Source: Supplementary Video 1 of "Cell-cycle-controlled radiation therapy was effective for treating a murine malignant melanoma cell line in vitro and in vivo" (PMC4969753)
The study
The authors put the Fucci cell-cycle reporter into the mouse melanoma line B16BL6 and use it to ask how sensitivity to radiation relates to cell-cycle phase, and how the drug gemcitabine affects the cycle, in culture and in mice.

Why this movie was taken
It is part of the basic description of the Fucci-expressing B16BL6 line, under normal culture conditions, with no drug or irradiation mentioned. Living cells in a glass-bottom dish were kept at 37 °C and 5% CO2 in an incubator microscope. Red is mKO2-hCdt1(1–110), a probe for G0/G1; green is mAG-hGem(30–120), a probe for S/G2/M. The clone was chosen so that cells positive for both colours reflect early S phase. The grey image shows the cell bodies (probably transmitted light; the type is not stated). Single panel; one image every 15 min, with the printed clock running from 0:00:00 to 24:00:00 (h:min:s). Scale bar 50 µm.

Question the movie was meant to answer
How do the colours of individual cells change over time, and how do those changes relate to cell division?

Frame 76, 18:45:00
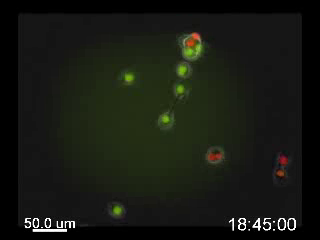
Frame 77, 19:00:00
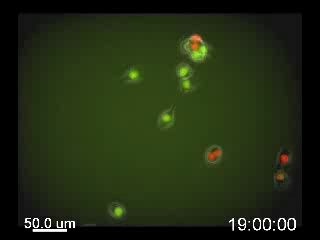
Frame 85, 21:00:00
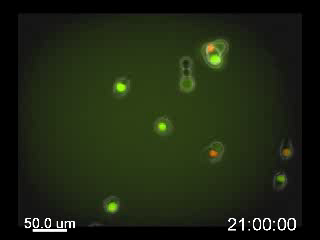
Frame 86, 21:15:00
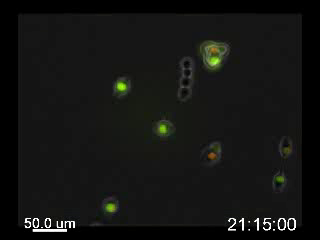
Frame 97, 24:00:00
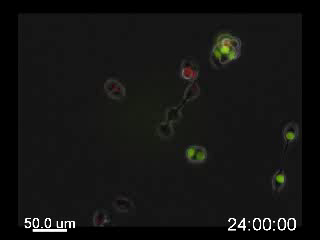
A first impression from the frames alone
A strand is lost from view in mitosis, then links a newborn to the same partner, and persists after the partner divides. Seen: a strand runs between the upper central daughter and its partner from about 19:15 to 20:30, then disappears as the upper cell rounds at 20:45. By 21:45 a strand joins the lowest newborn to the same partner. It is interrupted as the partner rounds, and by 23:00 it runs to the nearer of the partner's two daughters. Inference: the physical link may survive mitosis as a fibre too thin to see and be inherited by the daughter facing it. That would be a cell-to-cell connection passed through two divisions, and only one daughter on each side would keep it. Regrowth along adhesive residue left on the glass would look the same.

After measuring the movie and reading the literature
A cell link vanishes in mitosis, then reappears
In one chain of melanoma cells a thin strand goes out of view when a cell rounds up to divide, and about an hour later a strand again joins its nearer daughter to the same neighbour; the compressed movie cannot show whether this is the old link or a new one.

What cannot be settled comes first: whether any membrane joined the two cells throughout mitosis. That needs a membrane label and fast imaging; this file has neither.

What is seen is one chain of cells. The upper central cell is joined by a strand to a partner it had moved away from. The strand is clear until 20:30 (frame 83), is not continuous from 20:45 to 21:30 (frames 84-87) while the cell rounds and divides, and at 21:45 (frame 88) a strand joins the lowest newborn to the same partner. The partner then divides, and from 23:00 a very short neck joins the newborn to the partner's nearer daughter. Of nine mitoses that can be followed outside the top cluster, only these two had a strand across a gap just before rounding; a link is seen again in both, but the second pair almost touches.

Blank frames do not show rupture. The same strand is missing at frame 77 without mitosis, and another strand is interrupted and returns between frames 40 and 46. Simulated compression removes this strand once its contrast falls to between 30 and 60 % of normal, depending on the cut-off assumed.

Other measurements do not decide. The newborn's tip advances on the partner before the strand is seen, as outgrowth would, but also as spreading along a hidden fibre would. The second strand lies about 8 um to the side of the first, without common drift; this speaks against regrowth on the same track of the glass, but a taut fibre would move with its cells too, and both strands lie on the line between them. The partner moves away while the strand is absent and back afterwards, but more than a fifth of other windows show as much movement, so this is no evidence of lost pull. A stub at frame 84 points at the partner, and elsewhere fine tails on a rounded cell are followed by a daughter spreading into their place; these favour survival.

I lean slightly to loss and re-formation (about 50 %) over a surviving thread (about 40 %). That one daughter on each side has the link follows from geometry, since the daughters lie along the strand.

The paper does not discuss strands; Fig. 1b shows one between sisters. Bridges that outlast later mitoses are known in zebrafish (PMC3102083) and fibres that guide respreading in cultured cells (PMC7614879). What is left is a small single-chain example of a known kind.

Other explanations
1. The first reader's idea, a thin tether or retraction fibre that survives mitosis and guides the daughter: about 40 %. For: the codec would hide it; the same strand drops out at frame 77, and another strand (frames 40-46) is interrupted at 42-43 and 45 and seen again at 44 and 46, with no mitosis; stub at 84; elsewhere, fine tails stay below a rounded cell at 34-36 and its daughter spreads there at 37-40. Against: nothing continuous is seen in four frames. 

2. Regrowth along adhesive residue on the glass: about 10 %. Against: about 8 um offset from the last visible path without common drift. Residue from an earlier position is not excluded. 

3. Compression dropout alone, with an unchanged strand: not the whole story, since the rounded cell's protrusion retracts to a stub, but it blocks any claim of loss. 

4. Inheritance by one daughter on each side: needs no rule. In 2 of 2 events the daughters lie roughly along the strand, so only one faces the gap; in the second it nearly touches the newborn.

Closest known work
PMC3102083 (opened), the nearest: zebrafish epiblast bridges form as membrane tethers between daughters moving apart, persist for hours, and are 'not disrupted by subsequent mitotic activity'. Same: a link between separating cells that is there after a later division. Differs: embryo, membrane label, continuity reported; which daughter keeps it was not in the passages read. 

PMC7614879 (opened): retraction fibres persist in mitosis, keep a memory of the mother's shape and guide daughter respreading; oncogenic Ras severs them. Differs: attached to substrate, not to a neighbour. 

PMC13237313 (opened, a check, review): nanotubes form by protrusion or by cell dislodgement; passages read say nothing on inheritance through mitosis. 

Abstracts only: PMC4910015, PMC7521479, PMC4931277. 

Left as new: at most the setting (cultured melanoma cells, two linked divisions in a row), and only if continuity were shown, which it is not.

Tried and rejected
Partner moving away while the strand is absent, as a sign of lost pull: rejected, 21-23 % of windows from other cells move as much. Stage drift as cause of the path shift: no common shift. Path as a test of fibre versus outgrowth: both follow the line between the cells, so it only speaks against the same track on the glass. Tip advance: real, but fits both readings. Automatic tip tracking failed through merged labels and was redone. First central pair: touching before rounding, no test. Lower-right pair: strand gone at frame 30, hours before mitosis, no test. Cells without a strand as controls: their neighbours are mostly far away, so absence of a link to a non-sister says little. Laser cutting, membrane label and 1-2 min imaging cannot be done here; the codec test is a simulation with an assumed step, not a re-encode. Searches for nanotubes or tumour microtubes kept through mitosis: no closer match.

